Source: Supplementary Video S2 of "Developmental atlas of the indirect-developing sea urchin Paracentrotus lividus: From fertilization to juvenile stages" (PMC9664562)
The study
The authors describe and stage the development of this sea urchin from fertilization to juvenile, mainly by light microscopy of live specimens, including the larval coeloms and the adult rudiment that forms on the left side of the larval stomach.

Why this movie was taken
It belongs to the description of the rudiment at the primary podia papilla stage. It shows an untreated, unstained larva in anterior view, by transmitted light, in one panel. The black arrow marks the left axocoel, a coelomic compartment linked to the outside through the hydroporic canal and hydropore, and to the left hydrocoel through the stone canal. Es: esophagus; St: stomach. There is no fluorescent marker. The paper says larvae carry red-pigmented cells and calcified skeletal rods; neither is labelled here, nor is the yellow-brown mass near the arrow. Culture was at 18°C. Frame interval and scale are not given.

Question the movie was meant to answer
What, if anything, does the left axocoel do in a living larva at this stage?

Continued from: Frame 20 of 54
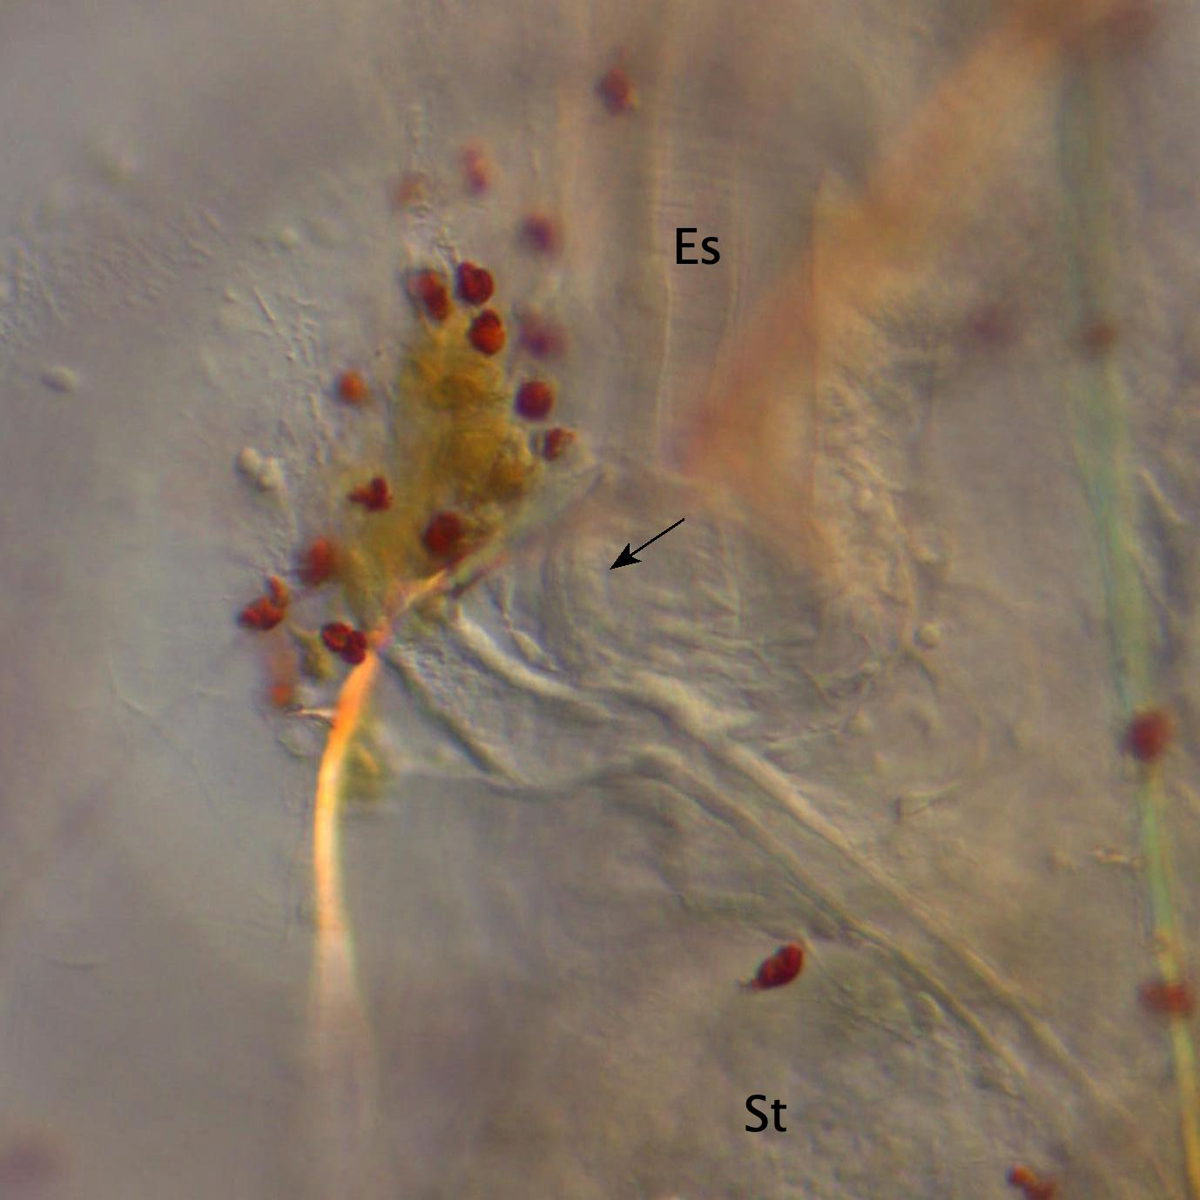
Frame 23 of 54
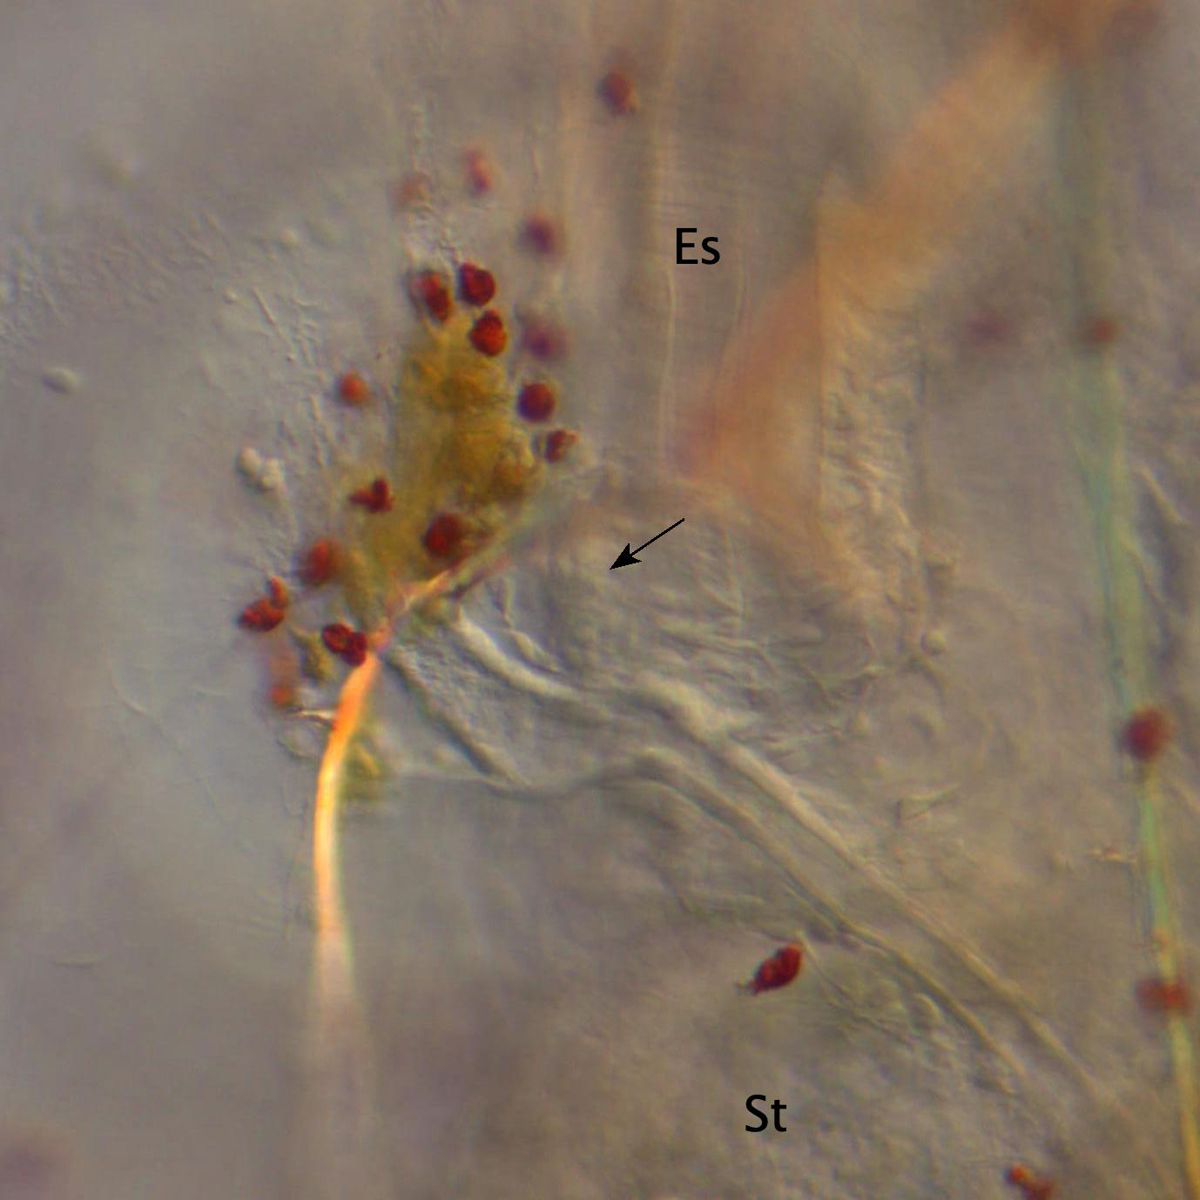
The axocoel completes its second contraction and holds it. Its wall, already soft and well inside its outer position at the start, moves slightly nearer the arrow and then stops as a broad, diffuse shadow. The concentric folds across the marked space break into less ordered oblique streaks, and the sac's floor sits raised along the refractive band, so the change involves the tissue across the sac as well as one margin. The wall looks much as it did during the first held contraction, about fifteen frames earlier.

Contractile cells in the coelomic epithelium are probably near full shortening, buckling the thin wall and tilting parts of it out of focus. The rod and nearby pigmented cells stay sharp and almost in place, so a change of focus alone explains this poorly. The esophageal walls show no constriction to match. Because the edge blurs, I can't measure how much the lumen shrank, and no fluid movement is visible. A renewed outward bowing would complete this cycle.

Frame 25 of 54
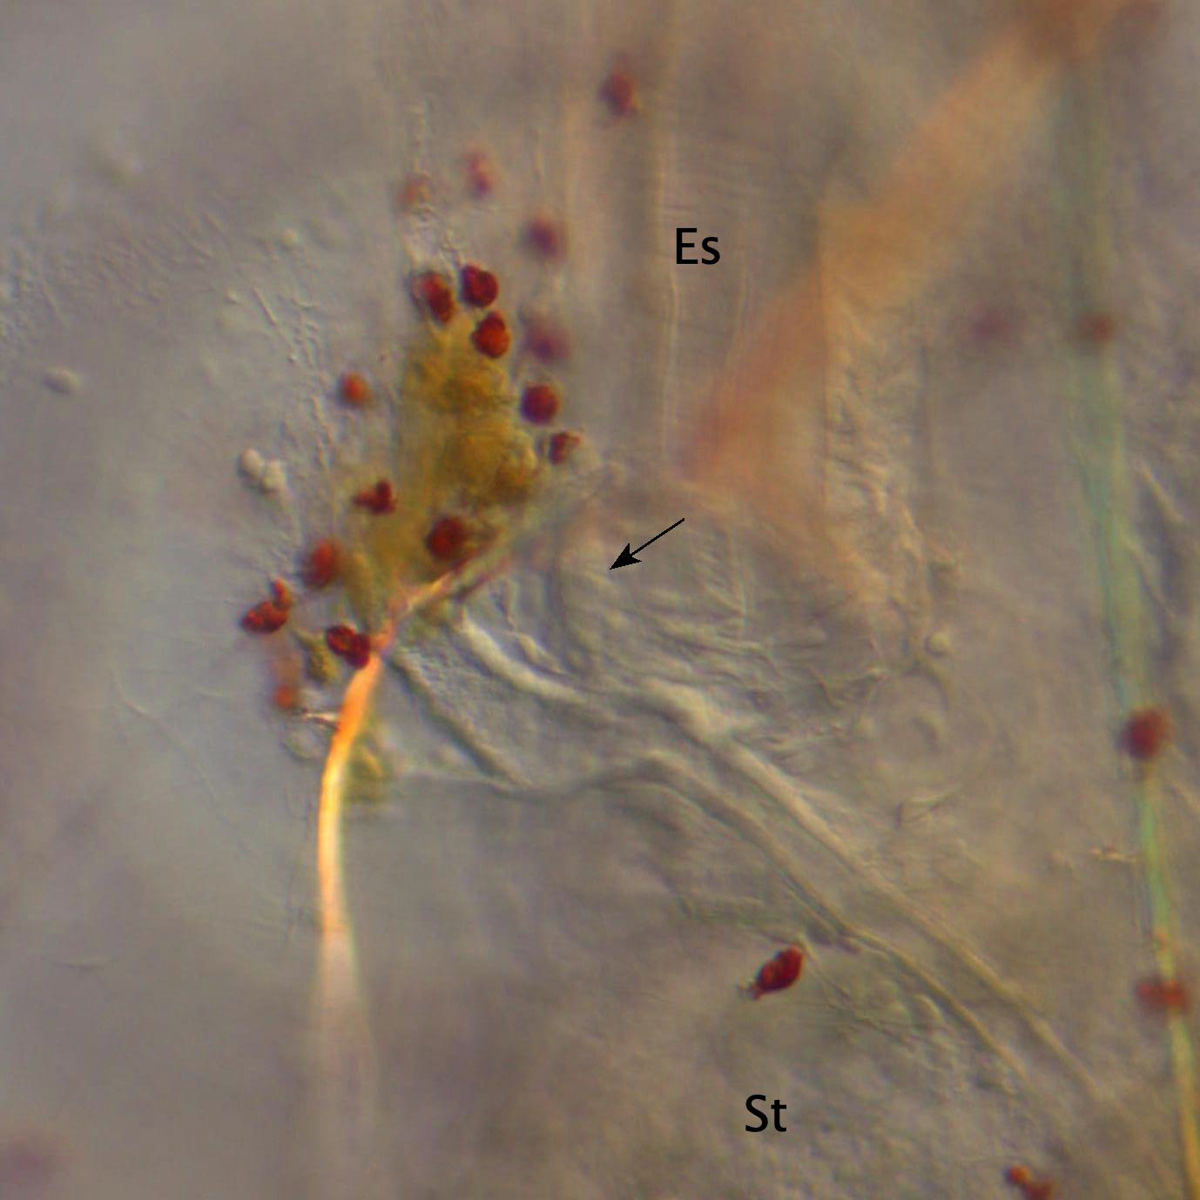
The axocoel holds its second contraction. Its wall, a diffuse shadow beside the arrow at the start, resolves into a smoother, sharper curve but stays at the same inward position, so the sac has not visibly begun to refill. Folds inside the marked space also become easier to follow as continuous curves.

Contractile cells in the coelomic wall are probably still shortened. The clearer edge could mean that tension is easing and a buckled epithelium is being drawn smooth before it moves, as the wall also sharpened late in the first hold. However, the rod and pigmented cluster shift slightly toward the axocoel together, so a small tilt of the larva probably contributes to the sharpening. The refractive band and stomach contours keep their form, and the esophageal walls show no squeeze. A hold of several frames between contraction and release now appears in both cycles, and no fluid movement is visible in either canal.

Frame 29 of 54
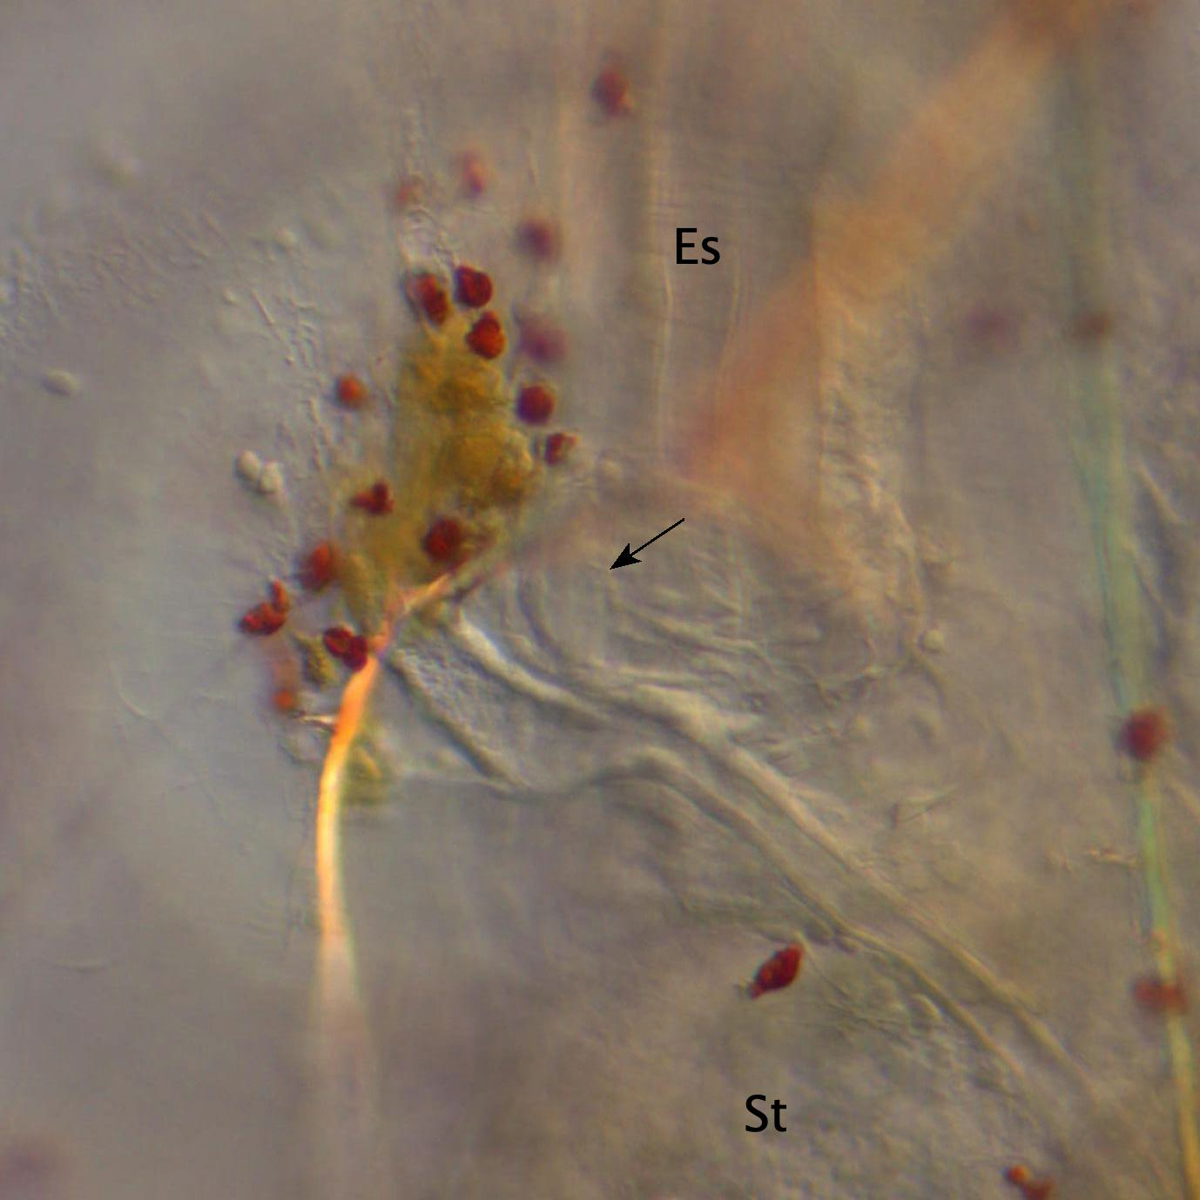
The axocoel releases its second contraction and refills. The wall stays close to the arrow at first as a dark, nearly straight edge, then loosens into a slightly kinked fold, and by the end is a crisp arc bowed toward the skeletal rod. A smooth, clear zone opens between this arc and the folds at the arrow tip, and the sac's floor settles back toward the refractive band, so the lumen widens on more than one side.

Most of the outward movement falls in the last steps, so release is somewhat quicker than the inward stroke, though the unknown sampling interval may hide intermediate positions. Contractile cells in the coelomic epithelium probably let go, and elastic recoil or returning fluid draws the wall taut. The rod and pigmented cells drift slightly in the same direction, far less than the wall, and the esophageal walls show no squeeze. The wall stands where it did at the same point of the first release, about fifteen frames earlier, which suggests a steady rhythm. Fluid direction remains unseen.

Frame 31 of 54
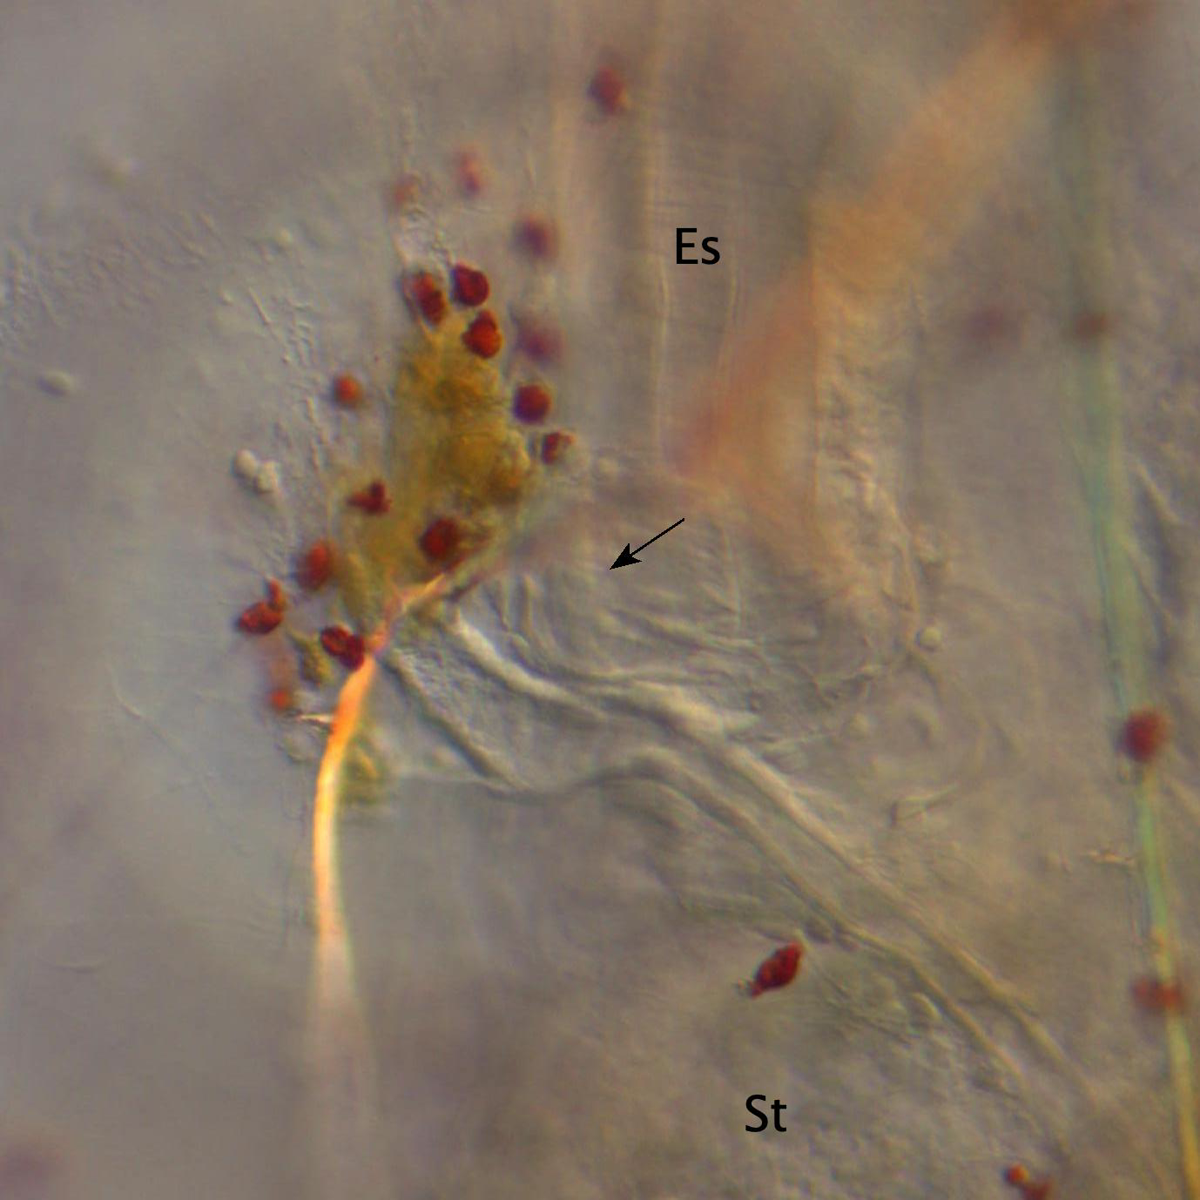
The axocoel finishes refilling and reaches its full outward position. The wall moves a little farther toward the skeletal rod and thins to a fine bright line, now lying close against several short, slightly kinked folds beside the refractive band. These folds keep their place apart from the small drift of the larva, while the wall comes up to them, so they probably belong to neighbouring tissue. The wall itself stays smooth.

The contractile cells are probably relaxed here, with fluid pressure or elastic recoil holding the sac round. The rod and pigmented cells drift together slightly away from the axocoel, which explains a small part of the wall's shift at most. The position matches the fullest expansion seen about fifteen frames before and the first frame of the movie, so the sac returns to nearly the same size after each contraction. The esophageal walls again show no squeeze, and no fluid flow is visible. The next inward stroke should follow soon if the rhythm holds.

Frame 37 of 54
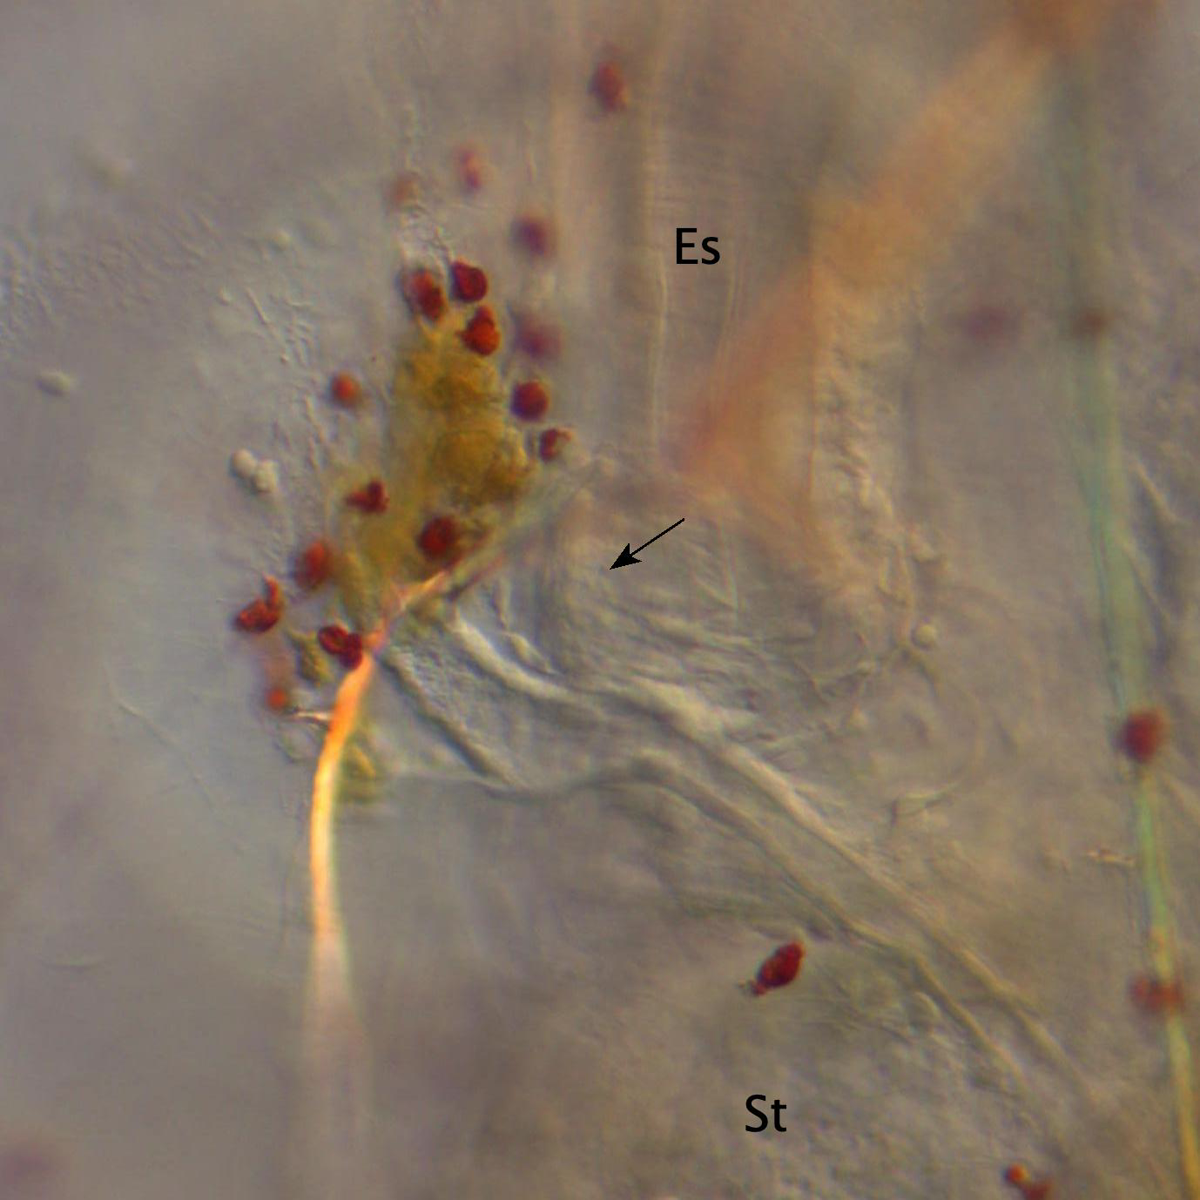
The axocoel makes its third contraction. Its wall first forms a smooth arc, then travels step by step toward the arrow, straightening and fading into a soft shadow that stops moving and stays displaced to the end. The rod and pigmented cells shift only slightly and the stomach contours keep their course, so the movement is mainly local. The short kinked folds beside the band stay where they were as the wall leaves them, as expected of neighbouring tissue.

The inward phase takes about four frames, close to the earlier strokes, and is again followed by a hold. It begins about fifteen frames after the previous contraction began. The stroke is somewhat shallower than the first two, so the depth varies more than the timing. Gradual shortening of contractile cells in the coelomic wall would explain the slow approach and the pause. The esophagus shows no matching squeeze. Fluid is probably displaced through one or both canals, but no flow is visible, and this stroke has yet to release.

